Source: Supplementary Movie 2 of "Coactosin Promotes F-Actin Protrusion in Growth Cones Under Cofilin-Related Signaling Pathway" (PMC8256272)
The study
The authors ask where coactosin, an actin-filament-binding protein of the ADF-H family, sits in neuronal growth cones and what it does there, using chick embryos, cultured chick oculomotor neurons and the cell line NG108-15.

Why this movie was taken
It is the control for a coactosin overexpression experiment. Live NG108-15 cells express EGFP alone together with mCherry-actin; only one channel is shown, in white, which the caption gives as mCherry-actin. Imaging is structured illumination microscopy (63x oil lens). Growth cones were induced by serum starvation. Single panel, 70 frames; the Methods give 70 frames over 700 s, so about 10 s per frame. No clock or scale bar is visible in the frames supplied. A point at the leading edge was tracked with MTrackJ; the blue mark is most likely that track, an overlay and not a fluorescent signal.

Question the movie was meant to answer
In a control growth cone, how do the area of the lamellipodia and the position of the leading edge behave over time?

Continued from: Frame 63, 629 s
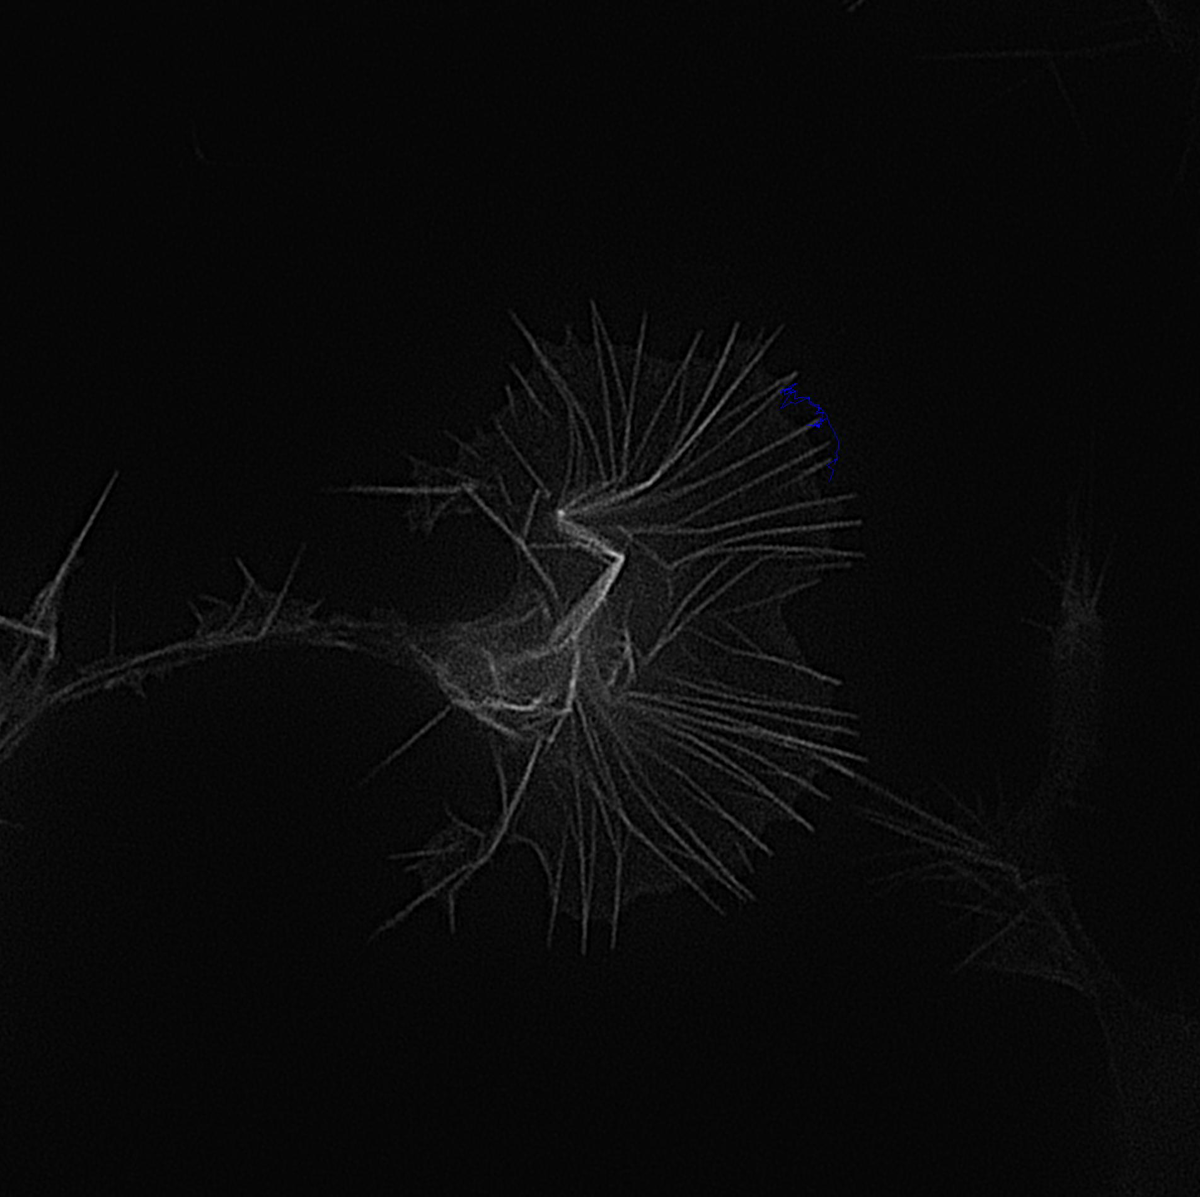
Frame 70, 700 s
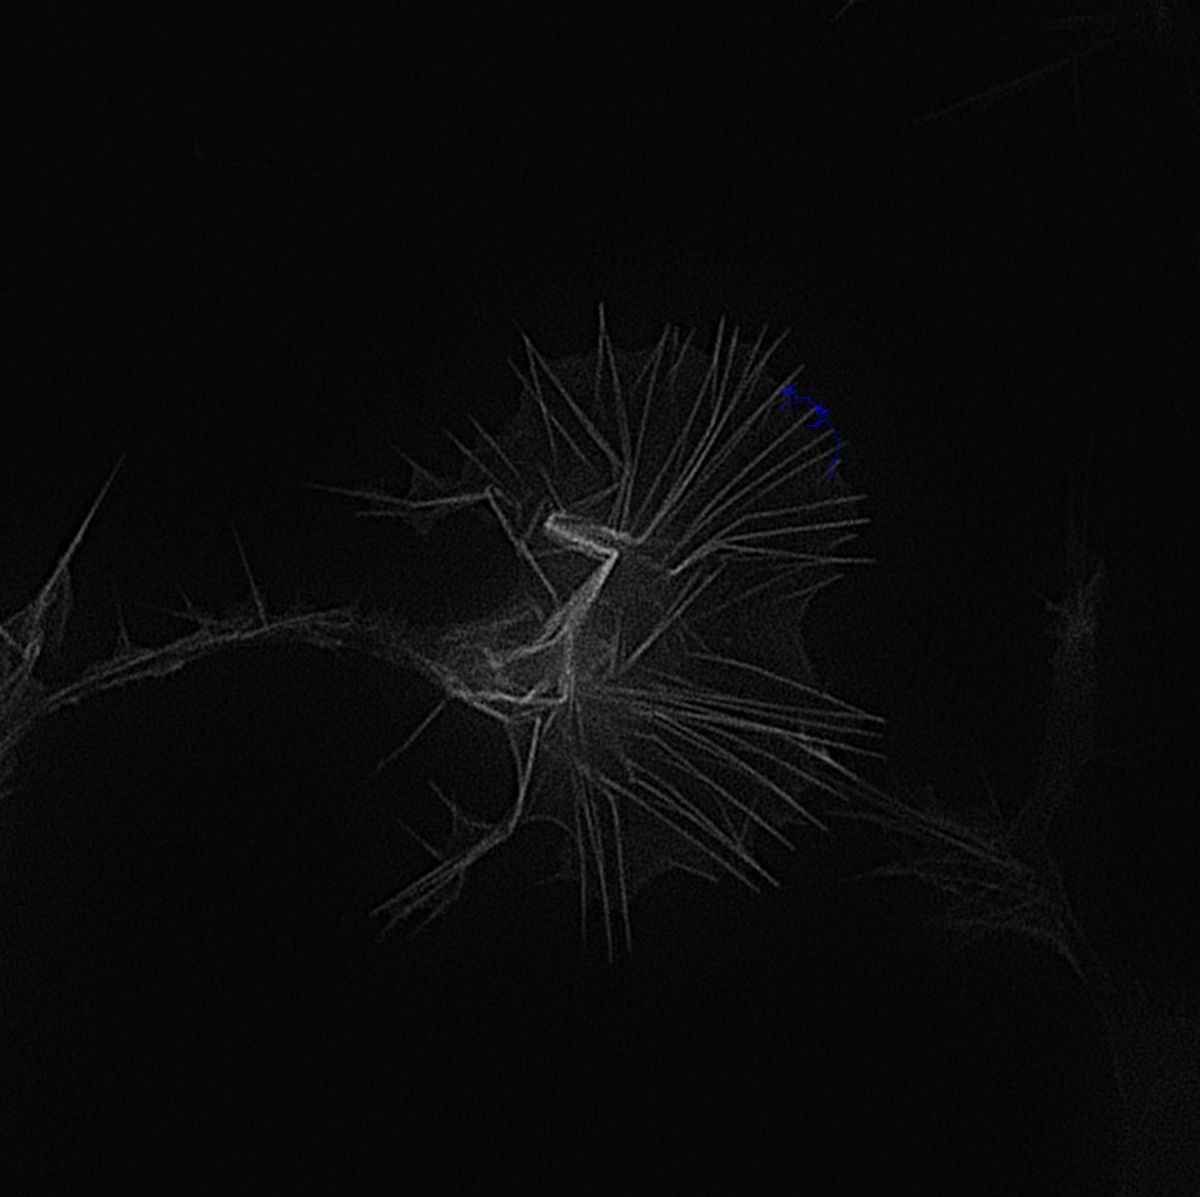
The growth cone closes its upper zigzag into a hairpin, because actin from the fan still moves inward while the inner corner scarcely yields. The bend where the upper bundles enter travels centripetally, and by about 670 s the outer arm lies nearly parallel to the inner segment. Continued retrograde flow against a resisting base fits best, with myosin II a probable contributor. The small central hook fades, consistent with another cycle of disassembly.

At the edge, distal and opposite-flank tips gain slightly, and veil advances into the distal notch. The bundle in line with the neighbouring cell's filopodium gains a bright, thickened patch of mCherry-actin near the margin, as local assembly or bunching at a contact could produce, though overlap alone would also add signal. The concave gap on the opposite flank persists, and the stout filopodium's side spikes align into a tighter sheaf as its small veil narrows. The shaft's triangular veil largely collapses, so that protrusion lasted only about two to three minutes.

The tracked point jumps outward around 660 s and mostly returns, with little net advance. Across 700 s the distal edge is back near its starting line, and lamellipodial area is similar, despite vigorous internal turnover.

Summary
This growth cone renews its actin continuously while its overall size changes little. mCherry-actin marks filopodial bundles, lamellipodial ribs and the veil between them. In growth cones generally, filaments assemble at the membrane and flow rearward; in Aplysia, depolymerisation is spread across the periphery, and the roots of filopodial bundles buckle in the transition zone unless myosin II is inhibited (PMC3281045). The movie fits that cycle. By 51 s spikes lengthened along the flanks; by 91 s veil filled in behind them. Bundles then swept sideways and joined into sheaves, most clearly on the upper flank (152–335 s). Their inner parts bent and kinked, and many faded: the first central loop between about 100 and 230 s, the central elbow by about 400 s. From about 233 s a neighbouring cell's filopodium lay end to end with one of the spikes. Later the upper bundles gathered into one trunk, which folded into a zigzag (507–629 s) and a hairpin (700 s). Inward flow against a resisting base, probably helped by myosin II, explains the folding; severing and depolymerisation probably explain the losses, though several coincide with focus corrections. Neither force nor these proteins were measured.

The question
The movie largely answers it. In this control growth cone, segmented area ends within a few per cent of where it began, but the edge is not still. The distal face withdraws by roughly a sixth of the fan's length up to about 335 s, then re-advances to its starting line by 700 s. Flanks extend as it withdraws, so area stays balanced. The same kind of edge measurement on the coactosin movie shows a sustained advance instead. The track runs mainly along the margin, toward the upper flank until about 270 s and then partly back. Its small outward gain, under a tenth of the fan's length, comes mostly in the first minute, so it misses the distal withdrawal and recovery. The veil is faint, focus varies, and the point may have switched spikes after 386 s. One cell of each kind cannot establish coactosin's effect.

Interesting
First, folded actin meets different fates. Central loops fade over one to a few minutes, whereas the upper trunk survives as a hairpin. Crosslinking might protect it from severing. That the trunk persists is clear; how fast the loops go is less so, because they may lie at another height, and the cause is a guess. Photobleach marks or speckle imaging, with labelled cofilin and fascin and myosin II inhibition, would test it.

Second, bundles sweep sideways and merge, so lateral rearrangement, as well as tip assembly, reshapes the fan. In rat hippocampal growth cones, filopodia with a cofilin-rich base also move sideways at that base (PMC9068697). I am confident of the motion but not of active zippering. Tracking individual bundles with fascin or myosin II perturbed would help; it would also show how much edge tracking reports swinging.

Third, the neighbouring cell reaches this growth cone: its filopodium grows toward the opposite flank, meets a spike there by about 233 s and stays aligned to 700 s, when a bright actin patch sits on that bundle. Contact might stabilise both, but different heights remain possible, so confidence is low. Three-dimensional imaging, membrane and adhesion markers, and comparison with isolated growth cones could decide.

